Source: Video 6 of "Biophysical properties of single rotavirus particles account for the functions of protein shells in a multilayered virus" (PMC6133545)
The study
The authors purify rotavirus particles with three, two or one protein layers, adsorb them on graphite in liquid, and probe single particles with an AFM tip, either by one deep push (nanoindentation) or by repeated low-force imaging (mechanical fatigue).

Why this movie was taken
It combines both tests on one triple-layered particle (outer VP7 with VP4 spikes, about 3.5 nm thick without spikes; middle VP6, 8 nm; inner VP2, 3.5 nm) in calcium-containing TNC buffer. There is no fluorescent marker: the left panel is surface topography, with brighter presumably meaning higher; the right panel is the height profile (nm) along the line between the white arrows. The caption gives 72 AFM images over about 155 min (roughly 2 min each), 100–120 pN per pixel, 1 pixel = 1.3 nm. Nanoindentations of about 40 nm were made at images 24 and 66. No clock is printed; video frames do not match AFM image numbers one to one, and the file may repeat from the start.

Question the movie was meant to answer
How do the particle's surface and height profile behave under repeated imaging, before and after each indentation?

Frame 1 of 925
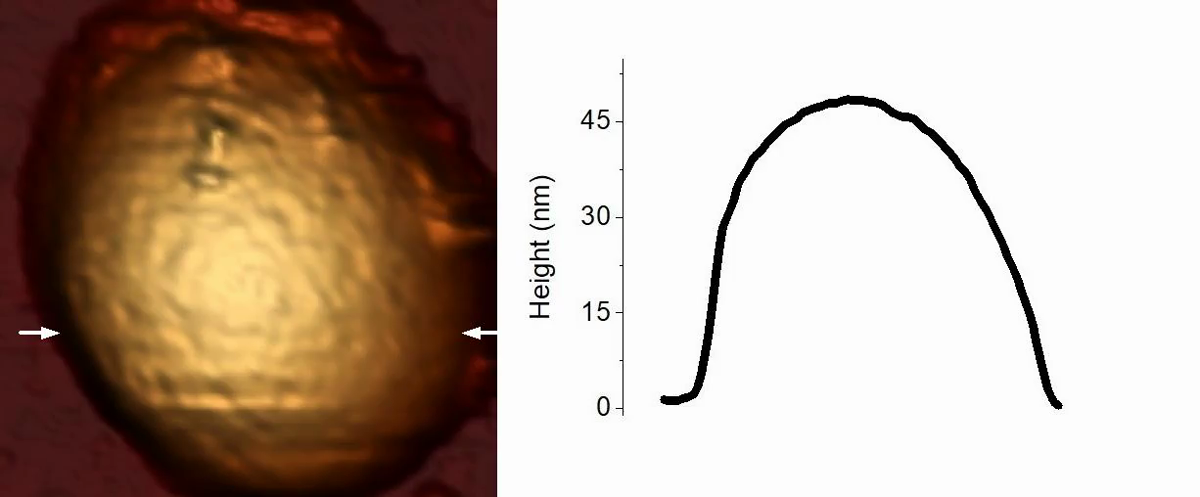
This is a single rotavirus, a dsRNA virus built as three nested protein shells. From structural work, VP2 encloses the eleven genome segments and their polymerases. VP6 trimers form the thick middle shell, and calcium-bound VP7 trimers cap them one-to-one, clamping the VP4 spikes in place. During entry, VP4 and VP7 help the virus cross the cell membrane. Low calcium then lets VP7 trimers fall apart, freeing a double-layered particle that transcribes its genome while still intact (PMC6258952). The outer coat must therefore be tough outside the cell yet removable, while the inner shells must last.

The calcium in TNC should hold VP7 together, so the experiment asks how mechanical stress alone breaks the particle: gentle repeated imaging, interrupted by two deep pushes.

The particle now stands as a largely continuous dome, its profile smooth and without a step or crater. Fine corrugations around the summit probably reflect capsomer relief, though individual trimers and spikes are not resolved. A small pit with a raised speck may be a local lesion or a disturbed spike; the straight ledge lower down follows a scan line and may be instrumental. The roughly 48 nm peak is below the 70–75 nm expected of an intact particle, and below the 65–72 nm at which two other triple-layered particles of the study start. The line misses the summit, but the dome's curvature puts the top only about 2–3 nm higher, so the particle is probably flattened on the graphite or already worn.

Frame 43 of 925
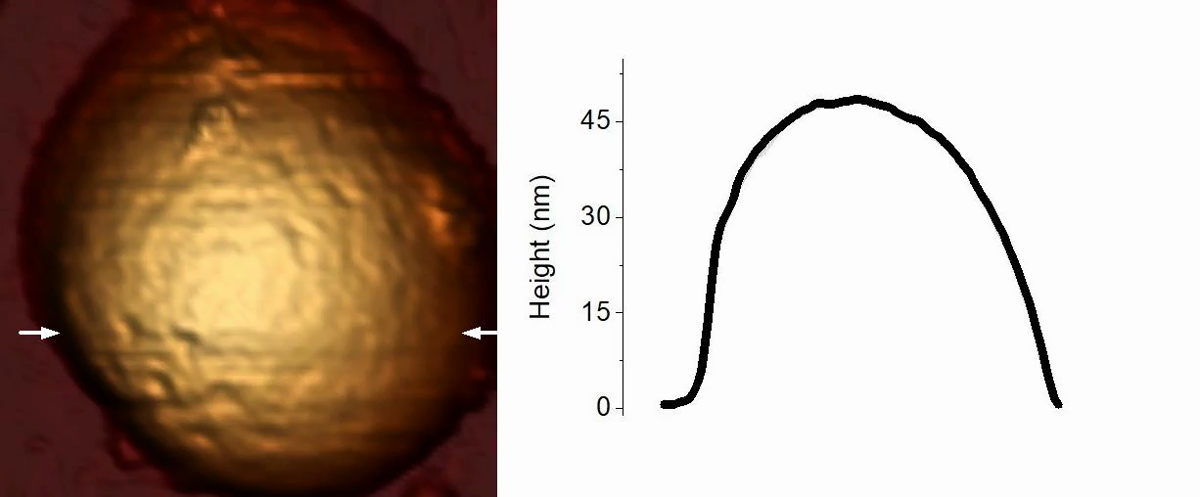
The outer coat is absorbing the repeated gentle scanning without measurable loss. This is the eleventh AFM image, about 22 min in and before the first indentation, and the profile peak has stayed at 48–49 nm while both flanks keep their shape. Losing a patch of VP7 under the line should leave a drop of about 3.5 nm, and none appears; local dips stay near 1 nm or less, and the notch beside the peak now is far smaller still.

Each pass at 100–120 pN probably only strains the coat elastically, with calcium bridging VP7 subunits and VP7 gripping VP6 beneath. Fatigue damage could still begin as rare local bond failures.

The irregular patch on the flank is the likeliest such site. The pit and speck change form from image to image, yet disorder stays in the same area, favouring loosened coat protein or a mobile spike over random scan noise. The patch does not clearly spread, and streaks along scan lines elsewhere come and go.

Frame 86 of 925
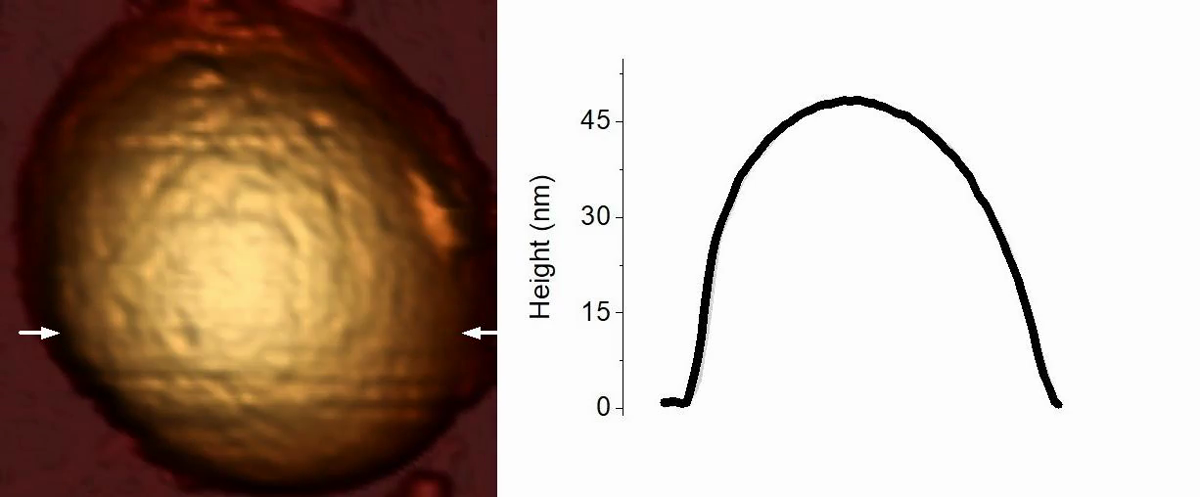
The outer coat is still holding under repeated gentle loading. Several more scans have passed, yet the profile still peaks near 48 nm and shows no step as deep as the 3.5 nm VP7 layer. With no crater either, the particle is probably still short of its first indentation. Strain from each pass seems to be recovered before it can free a cluster of VP7 trimers, though single-trimer losses away from the profile line could go unseen.

The flank beside the summit weakens my idea of growing damage there. The pit fades, returns and is still small now, while its rough surroundings look smoother. A loosened subunit or flexible spike remains possible, but variable tip contact explains much of the change. One scan shows the lower flank abruptly offset along a scan line, and the next shows it whole, so the tip or particle probably slipped briefly. A raised feature on the opposite flank persists, perhaps a spike or attached protein.

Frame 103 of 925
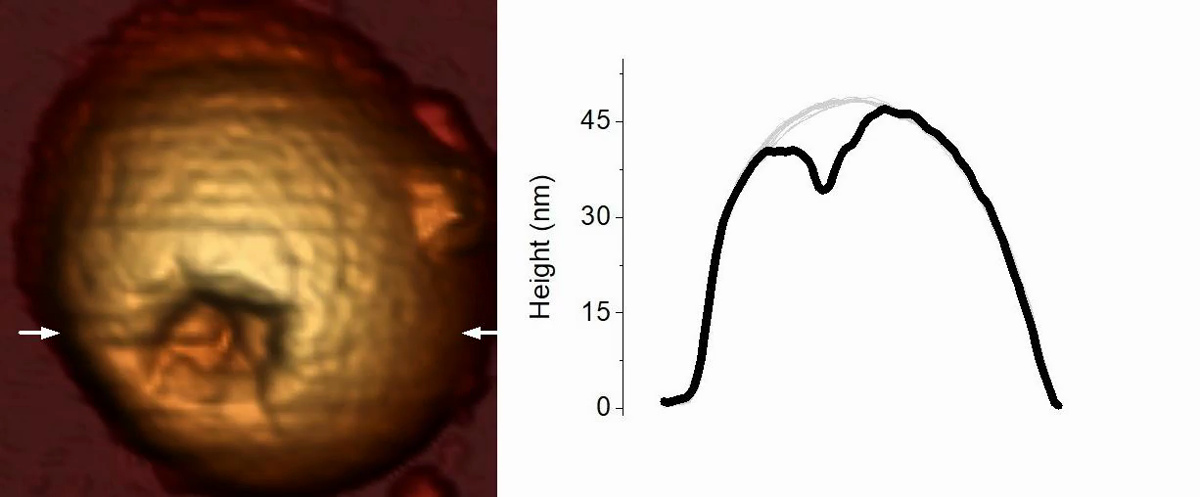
The virus's shell has just broken locally under what is almost certainly the first 40 nm indentation. The particle took 24 gentle images with only a shallow notch, then opened a jagged crater in image 25, the first after the push recorded at image 24. The profile falls to about 34 nm where it stood near 48. That loss of roughly 13 nm is far beyond VP7 alone and exceeds VP7 plus VP6 (11.5 nm), so VP2 was probably cracked or pushed inward too. Rough material inside could be displaced capsomers or dsRNA; topography cannot say which. A low patch also appears at the particle's foot, perhaps material shaken loose by the push.

The pit is much shallower than the push, and the far flank still follows its old curve, so most of the shell probably sprang back, although tip width and debris may hide depth. A crack runs outward from the crater, suggesting failure along capsomer contacts.

Over the four images before the push, a notch of about 1.3 nm persisted beside the summit. It is well short of a lost VP7 layer, so a slightly loosened or shifted capsomer, or altered tip contact, fits it better.

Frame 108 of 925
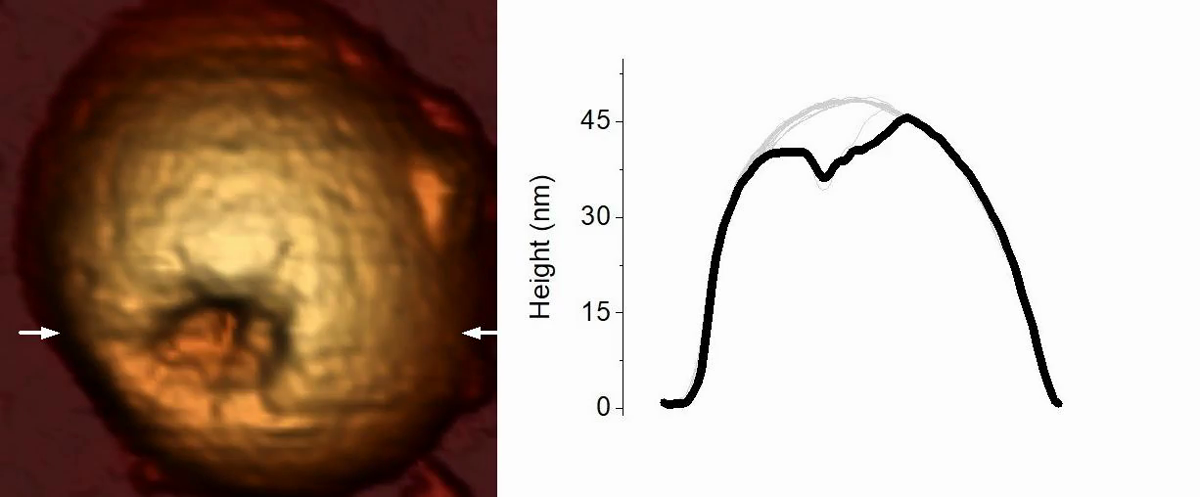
The wound is now giving way under gentle scanning. In about one AFM image, the crater's summit-side rim has dropped by roughly 3–4.5 nm, from about 46 to 41–42 nm, and the profile's highest point has moved outward to about 46 nm. Capsomers along the fresh edge have lost neighbours and the calcium-bridged contacts between them, so a load the intact coat tolerated can probably now bend or strip them. The drop is close to one VP7 layer and well short of VP7 plus VP6, but a tilted rim fragment would look similar.

The floor has risen by about 2 nm, to 36 nm, and its relief has rearranged. Loose protein settling, slight recoil or different tip contact could each explain this; it is not evidence of repair. Below the crater, the lowered, rough area looks broader, and a groove now runs sideways from the crack, though its alignment with the scan direction makes it uncertain as a fracture. Both outer flanks nearly keep their curves, so the damage remains local.

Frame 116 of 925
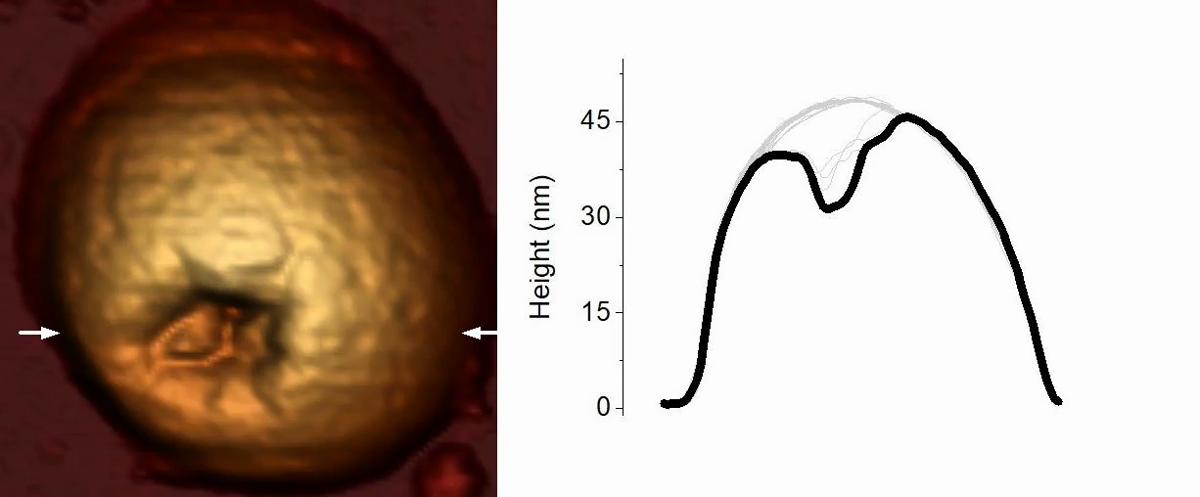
The wound has gone deeper and, inside its old shoulders, much wider toward the summit. After one scan with little change, the crater floor falls about 6 nm in a single image, to about 31 nm, and the wall on its summit side drops by up to 8 nm, roughly trebling the pit's width just above the old floor. The outer shoulders stay near 40 and 46 nm. The floor now lies about 17 nm below the original surface, slightly more than all three layers together (15 nm). The wall is therefore probably breached or bent into the core, and the earlier 2 nm rise fits loose material that the tip has now swept away or pushed aside. The looped ridge inside could be a torn shell edge or unstable tip contact.

Above the crater, two small notches now seem joined by a shallow step, perhaps where coat capsomers are separating or a plate is tilting. Two cracks below the crater persist, but the sideways groove has gone, so it was probably a scanning effect. The raised feature on the far flank has also disappeared, and the low patch at the particle's foot has faded, both consistent with loosely attached protein.

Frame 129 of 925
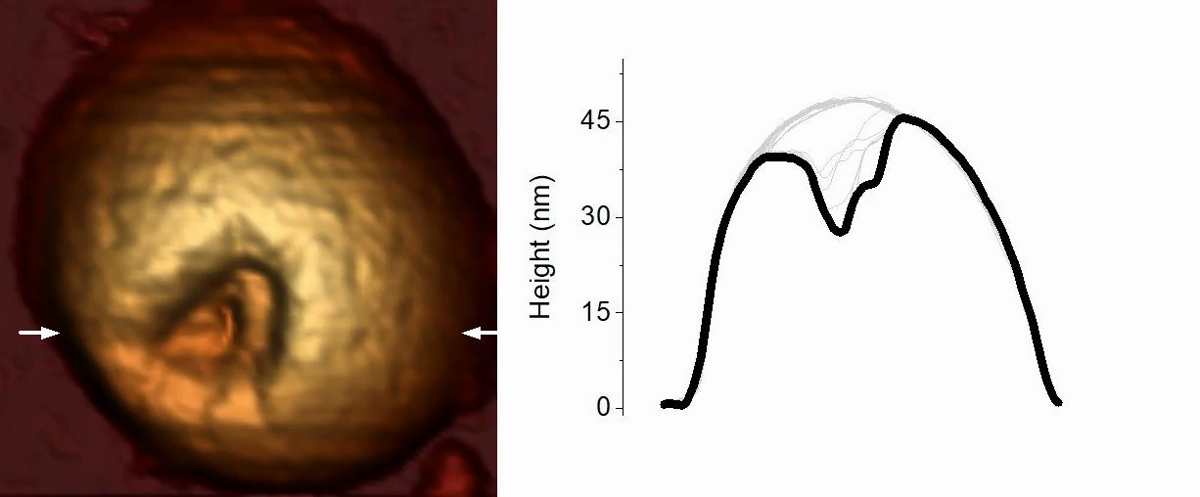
The wound is now growing mainly by failure of its summit-side rim rather than by deepening. Over three further scans, the floor drops early to about 27–28 nm and then holds. That is roughly 20 nm below the original surface, 5 nm more than all three layers, which strengthens the case for a breach into the core or a wall bent into it. The floor may have stopped at packed RNA and protein, or where the tip no longer fits.

In the latest scan, rim material that stood near 41–43 nm falls to a shelf at about 35 nm, beside an intact edge near 46 nm. This 11 nm step is close to VP7 plus VP6, so both may have been stripped to VP2, but the rounded slab seen there could equally be a sunken, hinged shell fragment. The short upright ridge inside persists, favouring a real torn edge over unstable tip contact.

Cracks above the crater shift between scans, and a lowered wedge now points toward the summit, probably along weakened capsomer contacts. The outer flanks still hold.

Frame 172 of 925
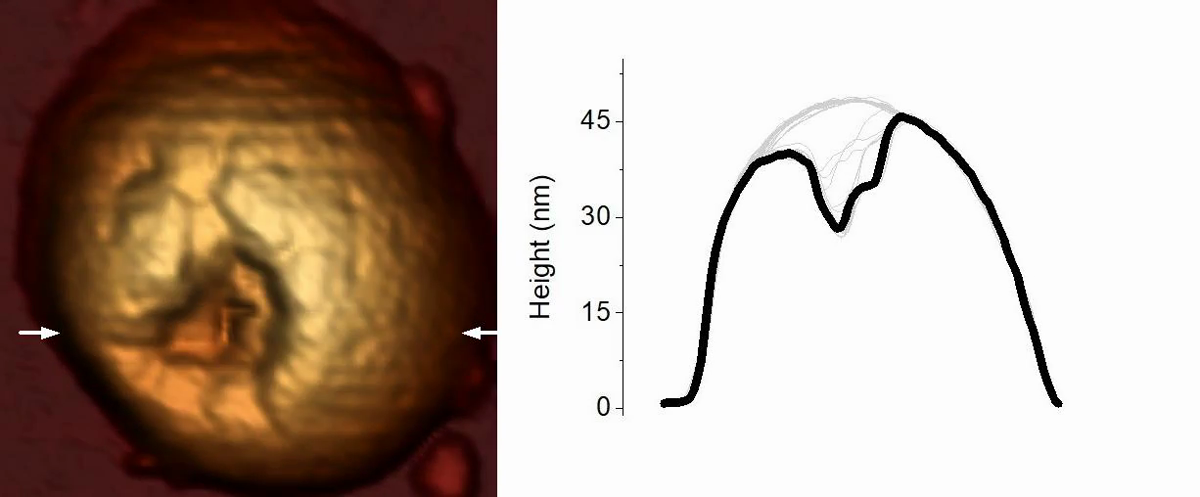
The virus's damage is now spreading outward over the surface while the deep wound stays almost still. Over ten further scans, about 22 min, the profile barely changes, with the floor at 27–31 nm, the shelf near 35 nm and the high shoulder near 46 nm. The shelf therefore seems well supported, whether it is exposed inner shell or a jammed fragment.

Away from the line, change is slow and then sudden. The small notch above the crater wavers for five scans, becomes a clear lowered wedge, sharpens over the next three, and then in a single image extends as an angular, branching strip toward the summit, with a second lowered patch beside it. Its sharp edges and shallow relief suggest VP7 trimers peeling off, exposing VP6, as each lost trimer leaves its neighbours less held. The profile misses this area, but the height shading puts the strip only about 3–4 nm below its margins, which fits one VP7 layer; with that rough estimate, cracked, slightly sunken plates of the whole wall remain possible.

The spread begins at the wound, so the indentation probably seeded a fatigue failure that the intact coat had resisted.

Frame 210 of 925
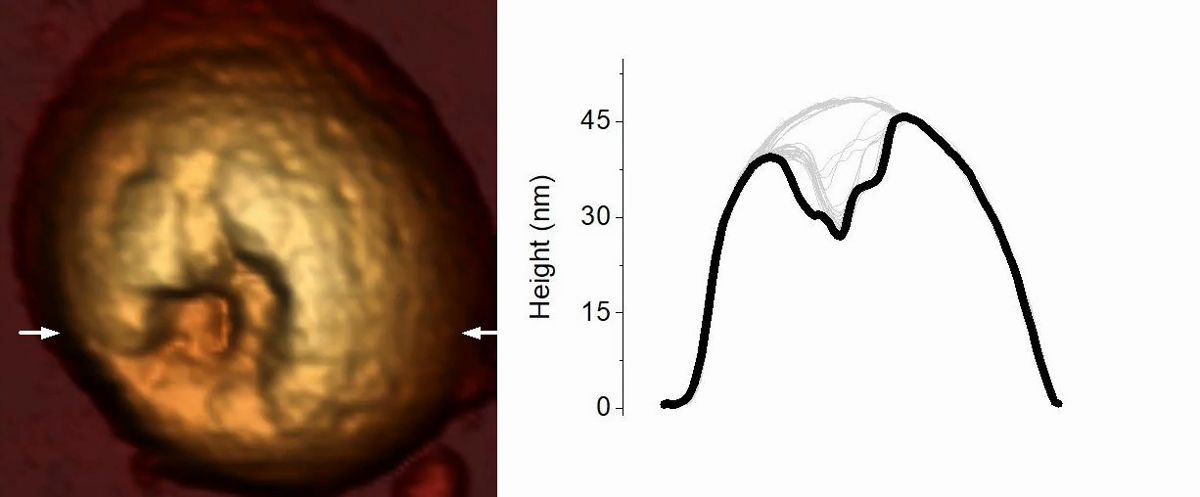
The wound has enlarged again, by sudden loss of the rim opposite the 35 nm shelf. For about seven scans the rim stayed at 39–41 nm and the floor at about 28–31 nm, changes no larger than scan-to-scan flicker. Then, in one image, the rim's inner part fell to a ledge near 30 nm, about 6–8 nm lower, leaving a squarer hole with a sharp upper wall.

That rim already stood some 5–7 nm below the original surface, so it had probably lost VP7 or sunk. The new drop is close to, or a little under, one VP6 layer, but the ledge now lies about 16–17 nm below the original surface, so VP2 may have given way too, or the block may have hinged inward. Failure in steps suggests that scanning weakens contacts until a capsomer cluster breaks free together.

The angular strip toward the summit keeps its outline, supporting a real lesion, but its spread has paused. The shelf and outer flanks hold, so the remaining shell still carries load.

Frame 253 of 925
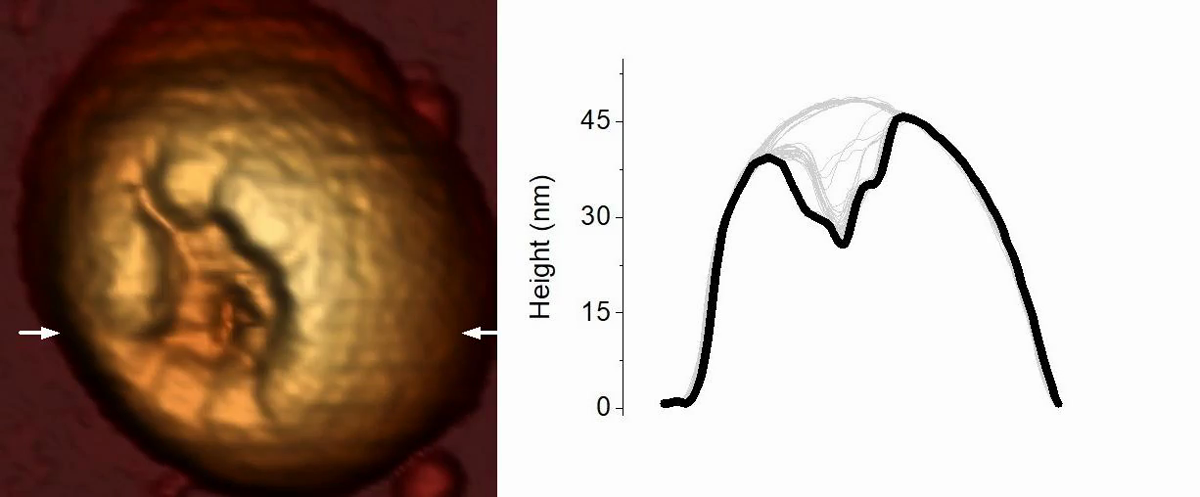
The wound has broken through toward the summit by losing a whole plate of wall at once. In the very next AFM image after the rim failed, the block between the crater and the angular strip gave way, leaving an open trough between them and isolating an elongated remnant of shell on the outer side. The lost rim had supported this plate from the crater, so the two failures are probably linked. The profile does not cross the plate, but the height shading suggests a fall of about 15 nm, from near 47 to 32 nm, which is about the whole wall's thickness; sinking would look the same. The summit end of the shallow strip survives at its old level, so it can still be a place that lost only VP7, while its edges marked contacts along which the full wall then parted.

Over the next ten scans, about 22 min, the new outline largely holds. A thin ridge along the trough persists, perhaps a torn edge or a fold in the inner wall. The floor stays near 26–28 nm. Small notches in the shelf beside it shift between scans, and its 35 nm step blurs once and then returns, so this inner edge may be loose, but further loss is not established.

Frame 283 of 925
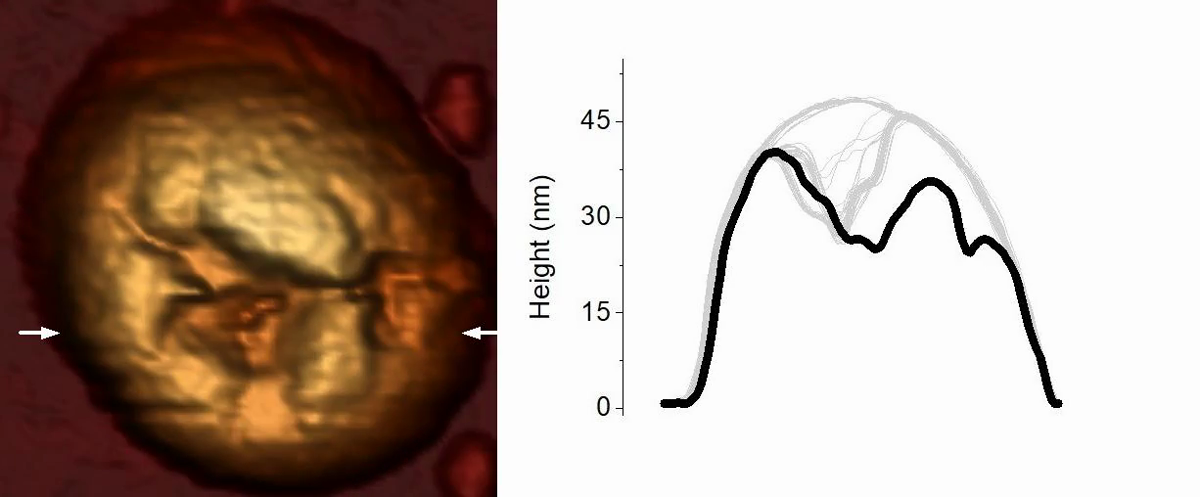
Much of the virus's standing wall has just failed, almost certainly under the second 40 nm indentation: the collapse first shows in image 67, directly after the push recorded at image 66. Over the preceding six or so scans the wound was nearly steady, with its floor at 26–28 nm and shoulders near 39 and 46 nm. Then, in one image, the high shoulder falls by up to 15 nm, about a whole wall's thickness. A block beyond it now peaks near 36 nm, about 8 nm below its former surface, and a second pit further out reaches about 25 nm, roughly 11 nm down. The block probably sank or tilted as a plate rather than being stripped layer by layer.

Fractures now run to the far flank and cut off a summit slab that keeps roughly its old height, so the crown is undermined rather than lost. After the first push that flank held; this time the breached shell probably could not share load around a closed curve. The deepest point, near 25 nm, lies where the 35 nm shelf stood, so the shelf has dropped about 10 nm, while the old floor still reads about 28 nm. The opposite inner ledge reads 3–4 nm higher, probably from displaced fragments or a slight shift rather than repair.

A separate lump now lies on the graphite beside the particle, probably shell or core material ejected by the push.

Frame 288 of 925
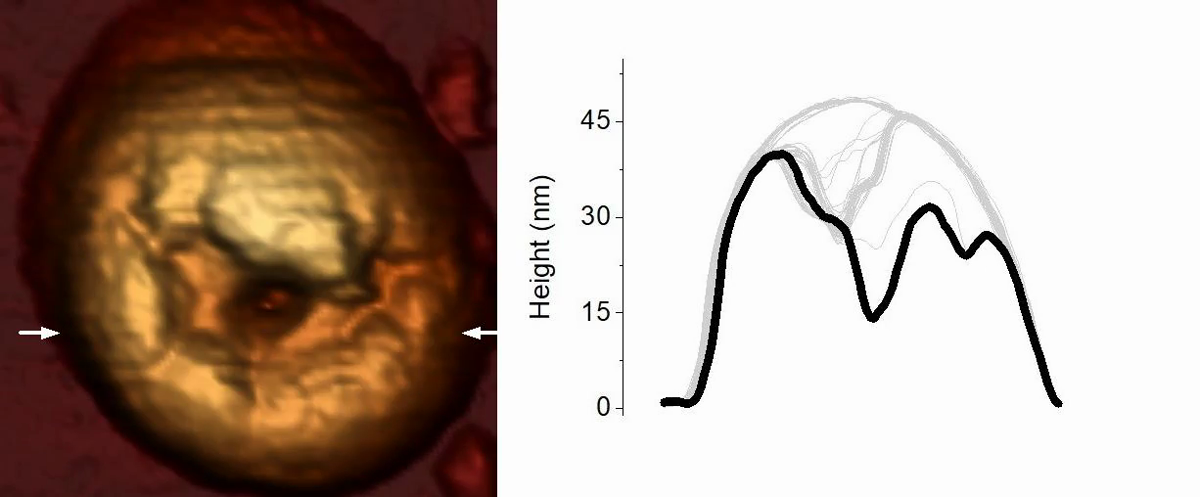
The virus's interior has just opened up beside the old crater floor, where the shelf sank in the previous image. In about one AFM image, the lowest point there drops from roughly 25 to 14 nm and the torn ridges inside give way to a rounded pit. The pit now reaches about 34 nm below the original surface, well past a 15 nm wall. Its floor height is close to one wall thickness above the graphite, so the tip may be nearing the opposite wall, though flattening makes that uncertain. Wedged wall or packed dsRNA was probably swept out or pushed aside; topography cannot tell which, and the remaining speck could be either. The old floor itself stays near 28–29 nm, so it is probably wall bent inward and braced, or firmly packed core, rather than a thin plug over a void.

The sunken block loses about another 4 nm, to about 31 nm, and breaks into rough pieces. The summit slab persists, and the outer flanks and 40 nm shoulder hold.

This opening comes one gentle image after the collapse, so the push probably loosened the support and ordinary scanning then cleared it.

